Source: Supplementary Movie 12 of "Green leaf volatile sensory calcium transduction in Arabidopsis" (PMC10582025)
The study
The authors expose Arabidopsis plants to volatile compounds of the kind released by damaged leaves, including the six-carbon aldehyde (Z)-3-hexenal (Z-3-HAL), and image cytosolic calcium in living leaves. They made lines carrying a calcium sensor in different leaf tissues.

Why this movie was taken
It is one of a set of cellular-level recordings, each from a line with the sensor in a different cell type. Here GCaMP3 (green, brighter when cytosolic calcium rises) is driven by the GC1 promoter, which the authors use for expression in guard cells, the cells that border stomata; other cells are not meant to be labelled. Leaf 1 of a plant about two weeks old is exposed to Z-3-HAL and viewed with an upright confocal microscope (488 nm excitation, 510–560 nm detection). Single panel; the printed clock runs from 0 to 191 s over 97 frames, about 2 s apart. The movie's caption does not say exactly when exposure began relative to 0 s. No scale bar is visible in the first and last frames.

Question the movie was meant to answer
Does the calcium signal in guard cells change during exposure to Z-3-HAL, and if so, when and in which cells?

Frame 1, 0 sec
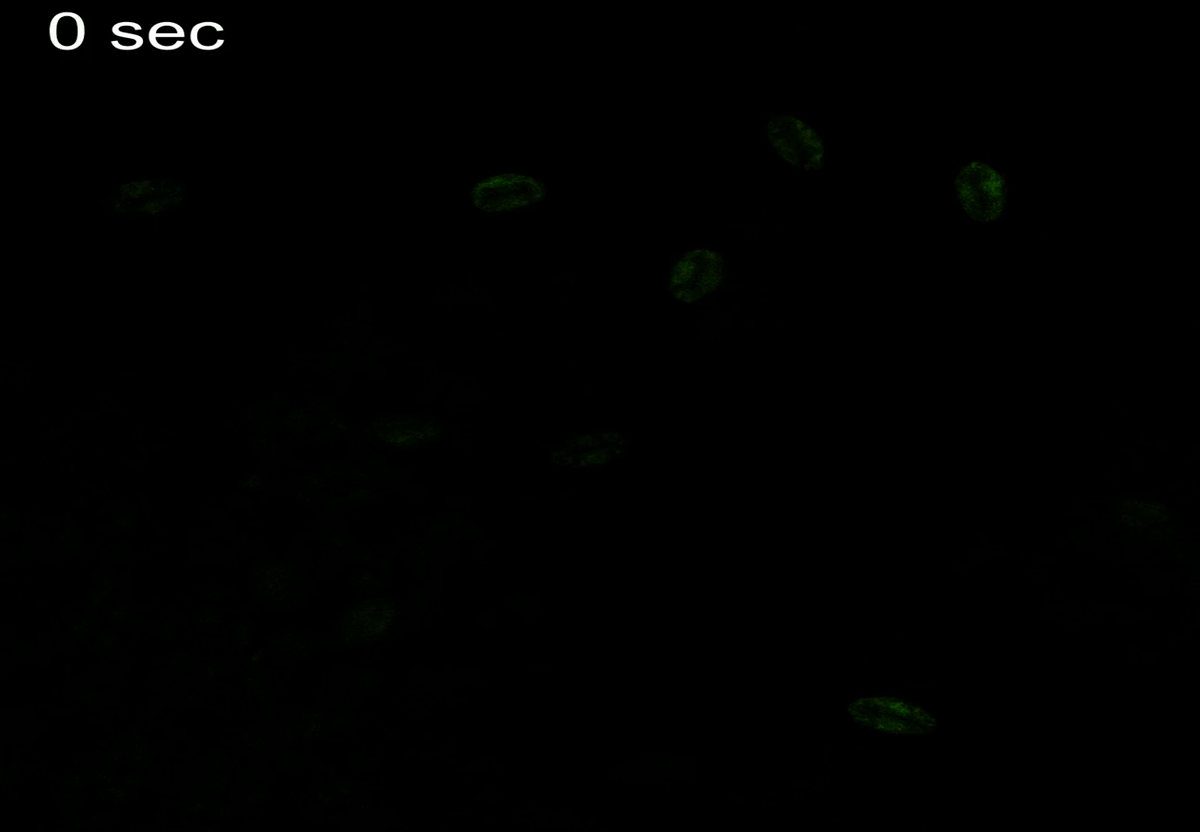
The guard cells of this young Arabidopsis leaf work in pairs, each pair bordering one stoma, the pore that admits CO2 and lets out water vapour. It is also a likely entry route for airborne volatiles. Guard cells open the pore by taking up potassium and swelling, and close it by losing ions and turgor. From other work, cytosolic calcium is a central switch for closure: calcium entering through plasma-membrane channels or leaving internal stores activates kinases that open anion channels. GCaMP3 brightens when it binds that calcium, so the experiment asks whether Z-3-HAL, a volatile from damaged leaves, raises calcium in these cells, and whether all pairs respond together.

For now the guard cells appear to be at low, resting calcium. About ten scattered pairs glow only weakly, as ovals with a darker middle where the pore lies, while the pavement cells between them are dark, as expected from the GC1 promoter. The patchy signal within each cell probably reflects thin cytoplasm pressed around vacuole and chloroplasts. Some pairs are dimmer, but differences in focal depth on a curved leaf or in sensor expression could explain that, so each pair is best compared with its own starting level. Whether the volatile has already arrived cannot be told from this frame.

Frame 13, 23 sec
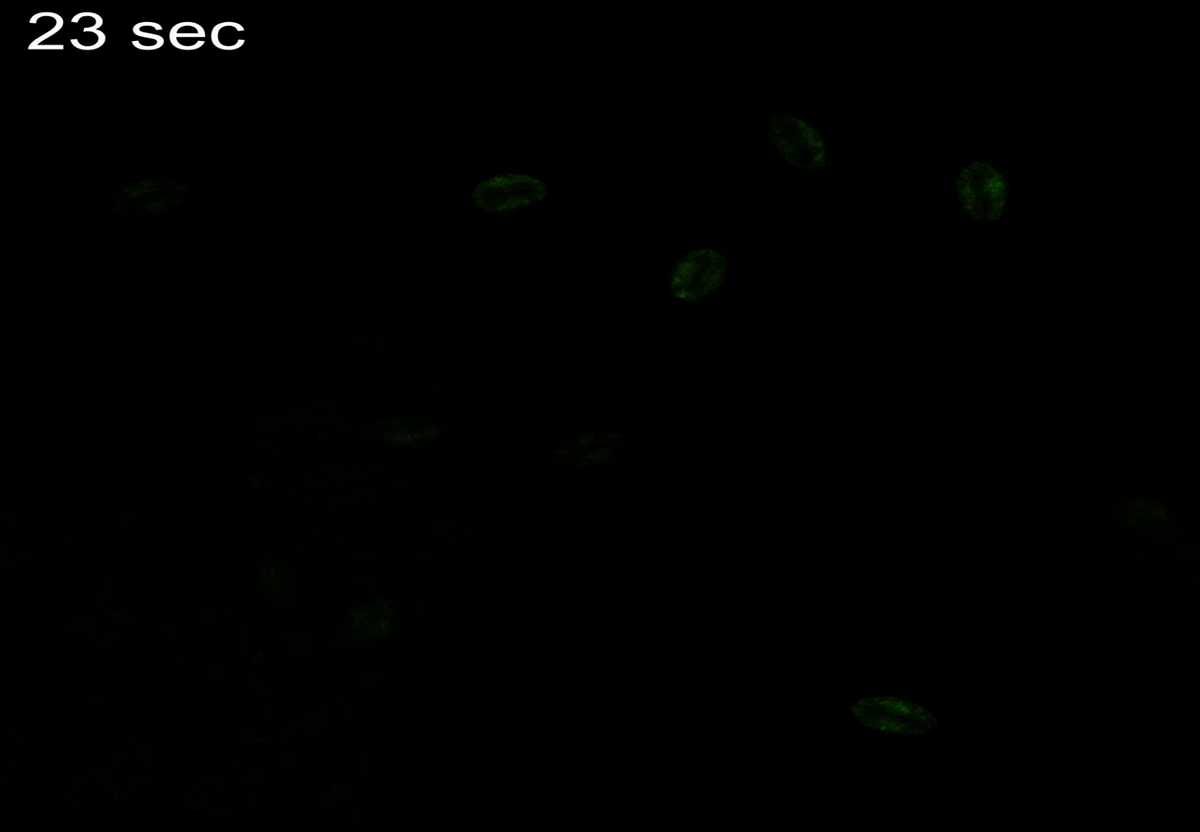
The guard cells stay near their resting calcium level through these 23 seconds. Each pair keeps roughly its starting GCaMP3 signal, and no rise spreads from one stoma to the next. At rest, calcium pumps and exchangers probably balance the slow leak into the cytosol, so either Z-3-HAL has not yet reached these cells at an effective dose or the steps between its arrival and calcium entry take longer than this.

One pair, near the middle of the upper group, has a small spot at one end of one guard cell that about doubles in the latest frame, clearly above that cell's usual flicker, while the rest of the pair barely changes. It could be a local calcium entry, but a bright particle streaming past or a burst of detector noise would look the same, and a single frame cannot separate them, so it does not yet count as a response. The steady stretch gives each pair its own baseline for judging later changes.

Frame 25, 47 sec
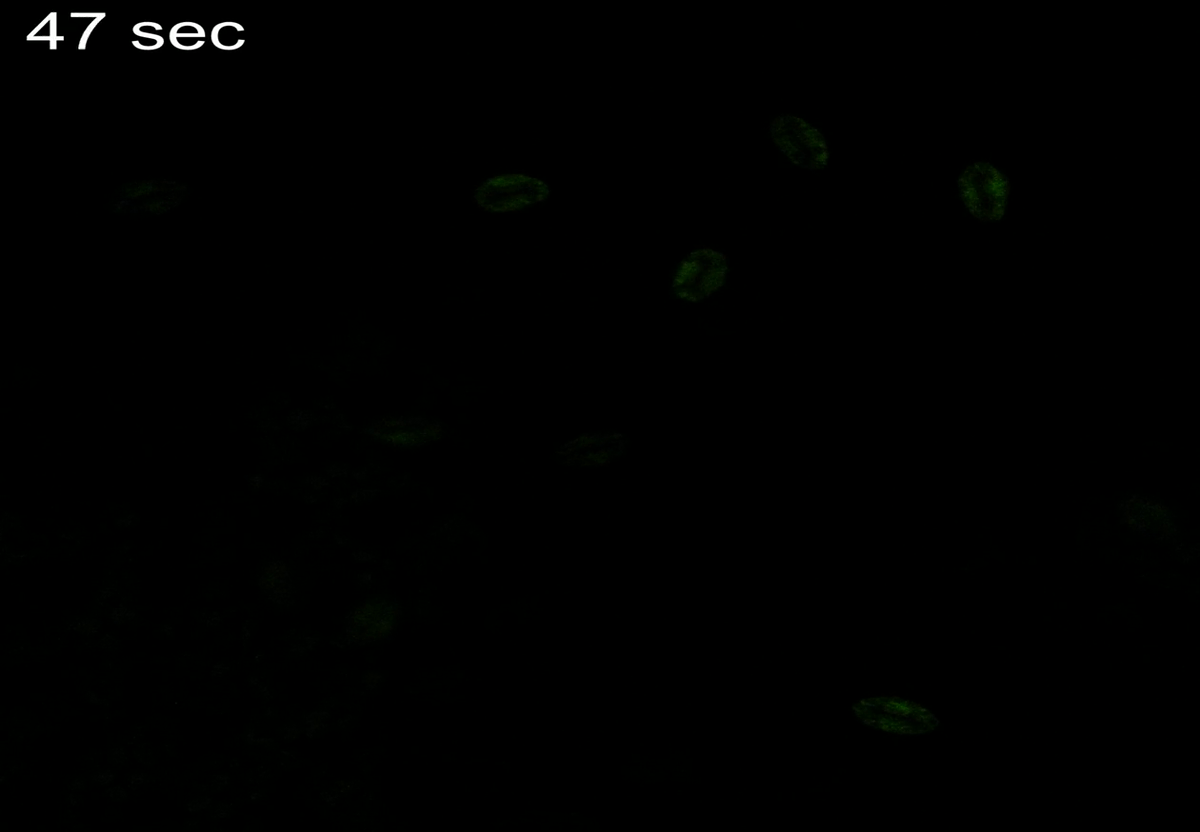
The guard cells are still at resting calcium 47 seconds in: no pair shows a sustained rise. Most hold within about 15% of their starting GCaMP3 signal, several sinking slowly, while the faint central and outermost upper left pairs have dimmed by about a third. Losses this uneven fit a slight focus drift with some bleaching better than a calcium fall shared by all cells. The bright spot at the end of one guard cell at 23 seconds lasted a single frame and did not spread, so it was not the start of a response. A very brief local calcium flicker, moving cytoplasm or noise could each explain it.

The pairs also keep their oval outline, with no clear sign of pore closure, as expected if the calcium switch has not been thrown. Because the time of exposure is unknown, this quiet period cannot be read as insensitivity to Z-3-HAL. The vapour may still be building up around the leaf, or the cells may already be taking it up without yet having crossed the threshold for calcium entry.

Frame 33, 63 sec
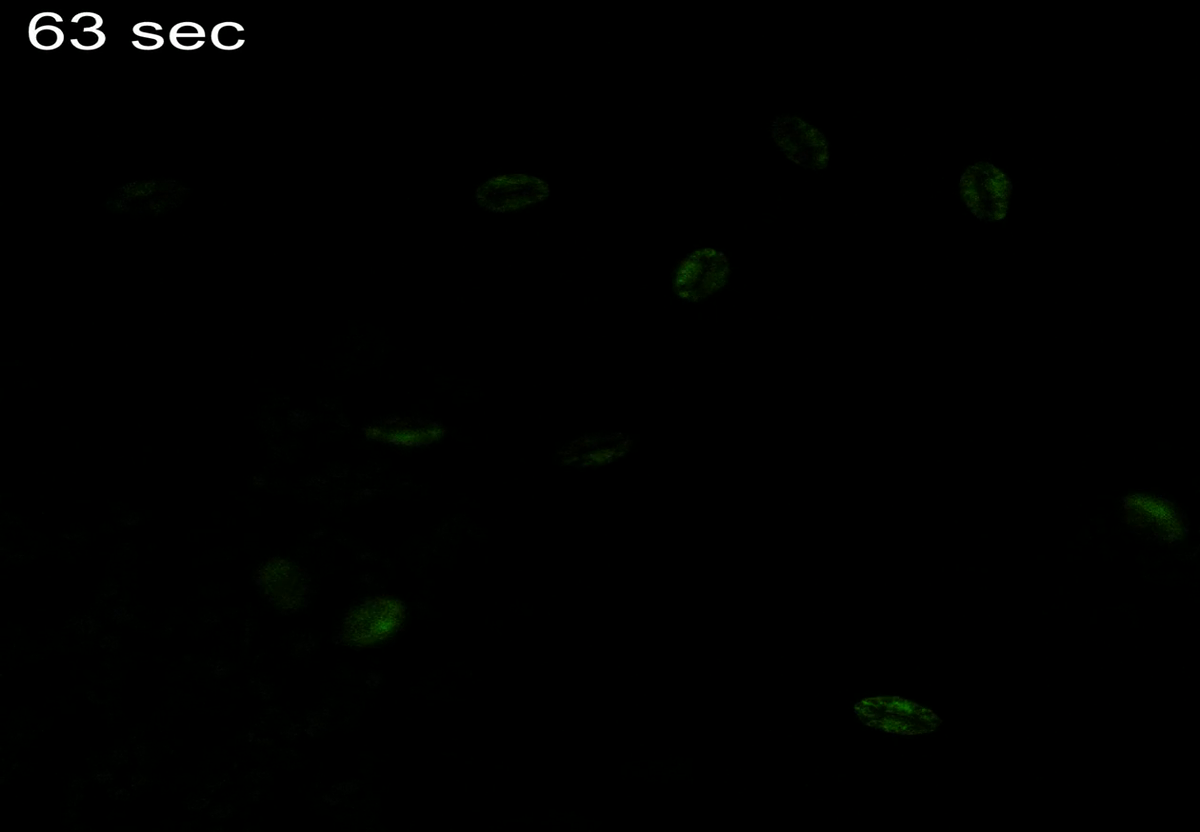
Cytosolic calcium is now rising in the guard cells of the lower half of the field, the first sustained response in this recording. GCaMP3 leaves baseline by about 59 seconds in the right-edge pair and the brighter lower-left pair, and by 61 seconds in the dimmer lower-left and elongated pairs. By 63 seconds the first two have risen about fivefold, the dimmer lower-left pair more than fourfold and the elongated pair about 2.5-fold. The bottom and dim central pairs have doubled, the upper pair nearest the centre is up by some 40%, and the other upper pairs stay near rest. The dim responders evidently did not lack sensor.

The two leading pairs are far apart yet start together, while the pairs above them lag, so onset may follow position in the leaf. Vapour reaching this part of the surface first would do that, but a signal relayed through unlabelled cells cannot be excluded. Calcium channels in the plasma membrane or internal stores have probably opened, but this sensor cannot tell which. In the right-edge pair one sister is about sixfold up and the other about fourfold, so sisters may respond unequally, although tilt could contribute. A focal shift alone cannot explain gains this large. Pore closure is not yet evident.

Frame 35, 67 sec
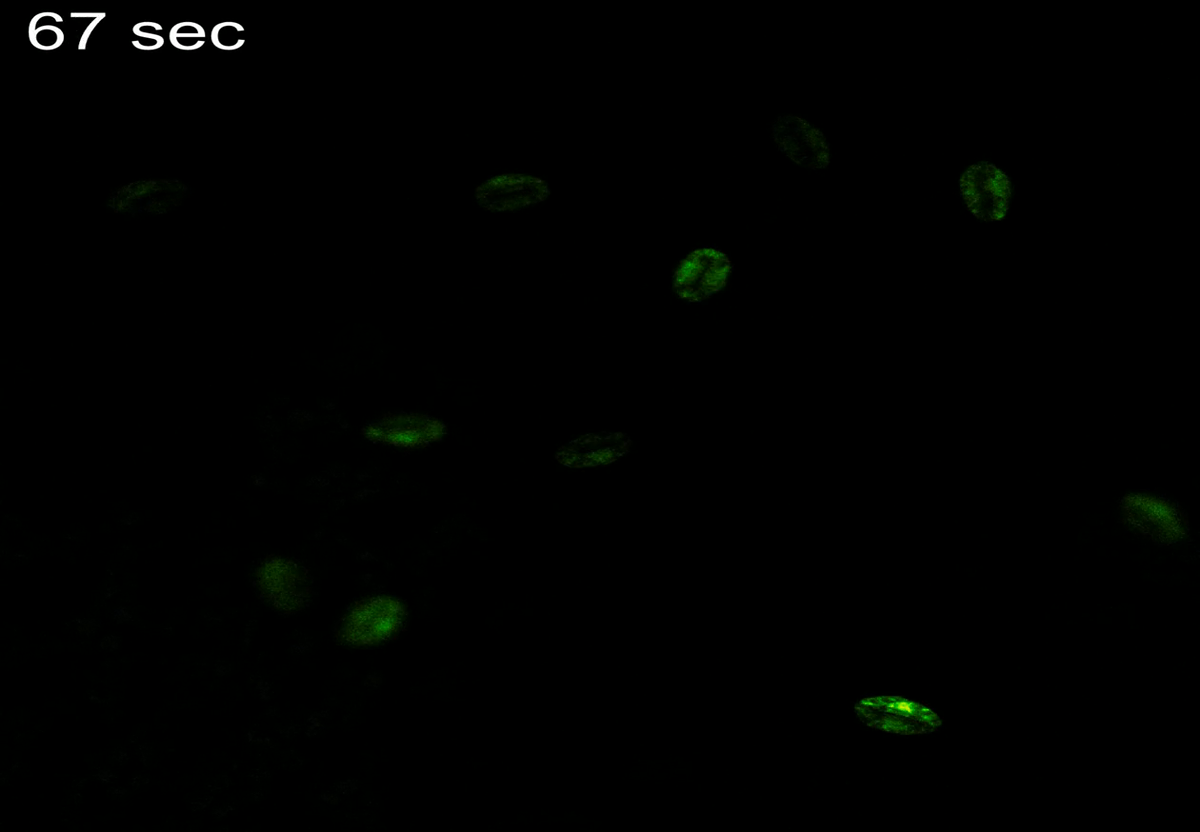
The calcium rise is moving up through the guard cells, pair by pair, and sister cells within a pair do not always keep step. The bottom pair, which had doubled by 63 seconds, is now the brightest. One of its guard cells has reached almost six times its resting GCaMP3 signal and the other less than four, with the strongest signal in a patch beside the pore. Such a steep rise suggests that calcium is entering or being released faster than pumps and buffers can clear it. The patch was already the brightest part of that cell at rest, so it probably marks thicker cytoplasm or the nucleus rather than a local source.

In the elongated pair, the second guard cell now shows beside the one that brightened first, a second or two behind it. The upper pair nearest the centre has tripled in both cells, and the upper right and outermost upper left pairs have doubled, while the inner upper left pair has barely started and the top pair is still at rest. Recruitment thus runs broadly from the lower to the upper part of the field, as a vapour front or a relayed signal would produce, with differences in sensitivity adding scatter. The pores show no clear closure.

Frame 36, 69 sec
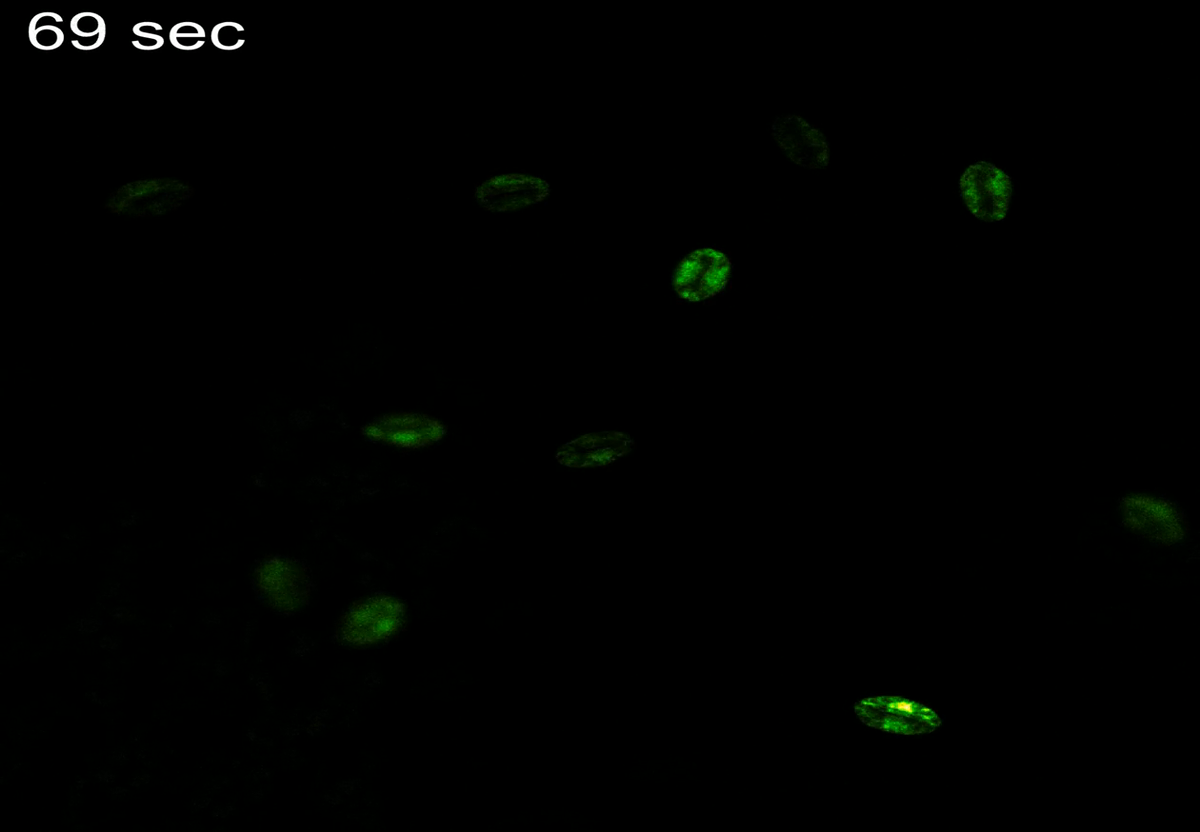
The calcium rise is still strengthening in the later-recruited guard cells, while the first responders have levelled off. In the upper pair nearest the centre, GCaMP3 climbs in both sister cells within two seconds, from about three to five times rest, most strongly midway along each cell on either side of the pore. These two sisters keep step, unlike those in the bottom pair, so unequal timing is not a general rule. In the bottom pair, the patch beside the pore intensifies and the second guard cell also gains signal. The mid-cell position in both pairs is where guard cells usually hold their nucleus and surrounding cytoplasm, and the same places were brightest at rest, so the pattern may reflect more sensor in the light path rather than a local calcium source.

The brighter lower-left and right-edge pairs change little, perhaps because calcium removal is catching up with entry. The upper right pair is now about threefold above rest and the outermost upper left pair more than threefold, after each had doubled by 67 seconds, so both are clearly recruited. The inner upper left pair is up by about 60% and the top pair has hardly moved. The pores keep their outlines.

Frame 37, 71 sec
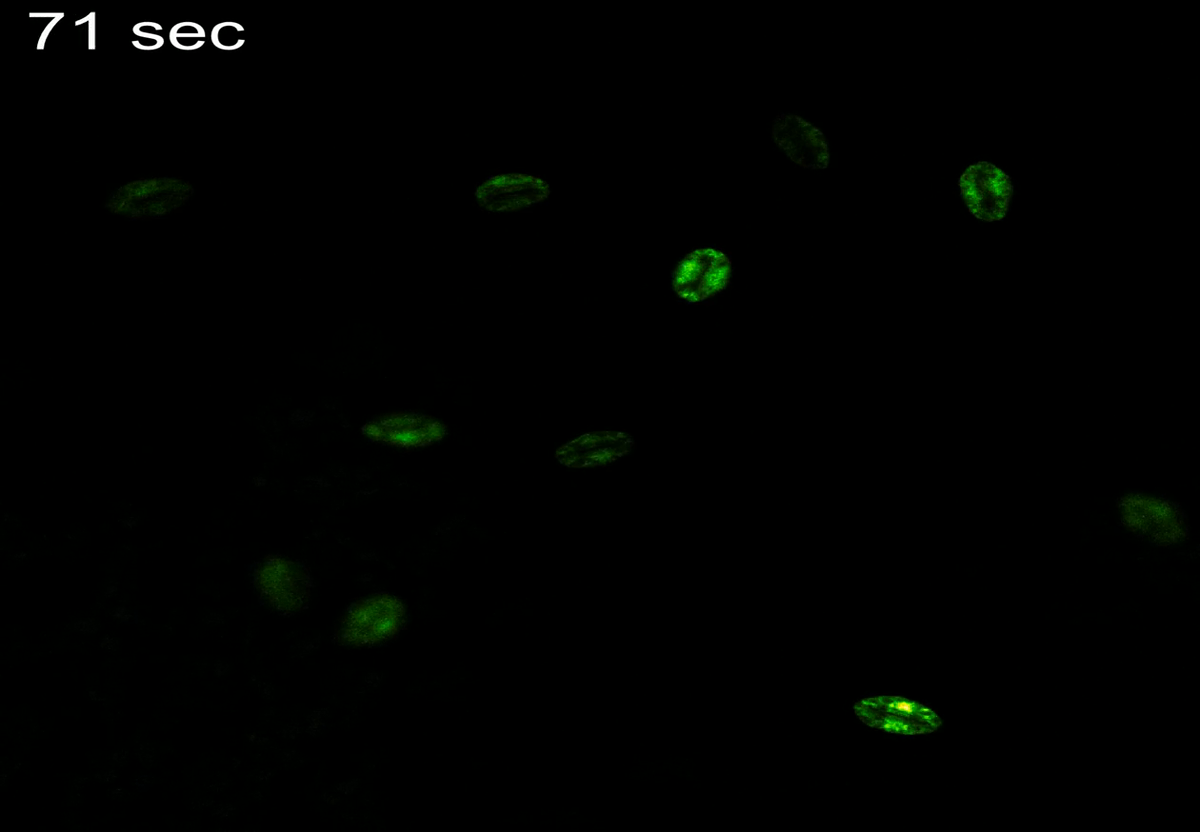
The calcium rise has now reached the last upper guard cells while slowing in the pairs recruited before them. In the upper pair nearest the centre, both sisters gain more GCaMP3 signal, still strongest midway along each cell, but the step is about half the one before. Calcium removal may be starting to match entry there, although the sensor's own binding kinetics also shape the curve.

In the bottom pair, the second guard cell brightens beside the pore, opposite the patch in its sister, while the sister holds about steady. The lagging cell is therefore catching up, which suggests the two sisters differ mainly in timing rather than in whether they can respond.

The right-edge and lower-left pairs stay on their plateau. The upper right pair gains again, to almost four times rest, the outermost upper left pair passes fivefold despite its faint label, and the inner upper left pair has more than doubled. The top pair is up by about half, the beginning of its rise. Every labelled pair has thus begun to respond, with those farthest from the first responders generally last. The pores keep their outlines, so any closure must lag behind the calcium signal.

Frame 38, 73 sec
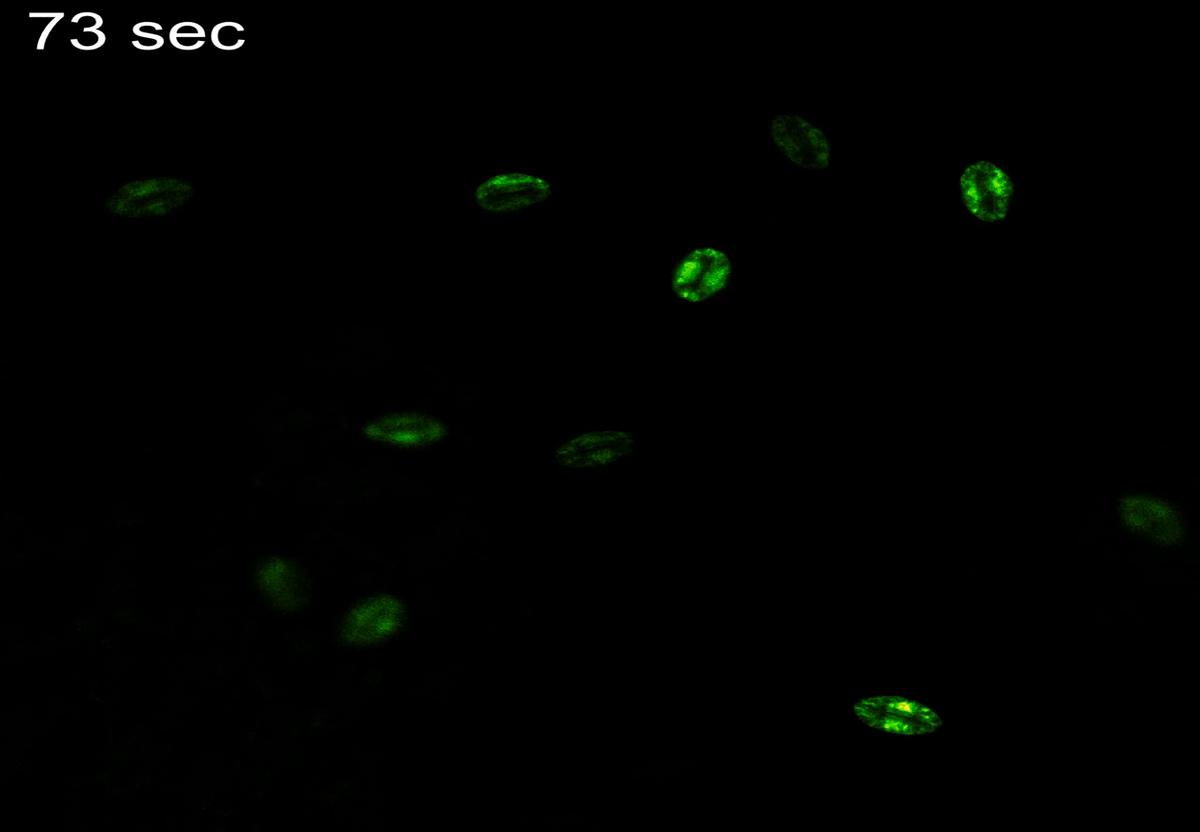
The calcium rise is now steepest in the upper guard-cell pairs. In the upper right pair, GCaMP3 brightens in both sister cells within two seconds, mostly in patches midway along each cell on either side of the pore, and reaches about five times rest. It passes half of its rise roughly eight seconds after the right-edge pair did. The inner upper left pair climbs to more than threefold, mainly in one sister, the top pair passes twofold, and the faint outermost upper left pair reaches more than sevenfold. Guard cells probably differ in when the volatile or a relayed signal reaches them, and perhaps in how much they need before calcium enters.

In the pair nearest the centre, one sister gains slightly while the other holds, consistent with an approach to plateau. The lower-left and right-edge pairs hold about steady. In the bottom pair the sister that led starts to fall while the one that lagged still gains, so the pair as a whole looks level although its two cells are in different phases. The dim central pair also slips slightly. The pores show no clear narrowing.

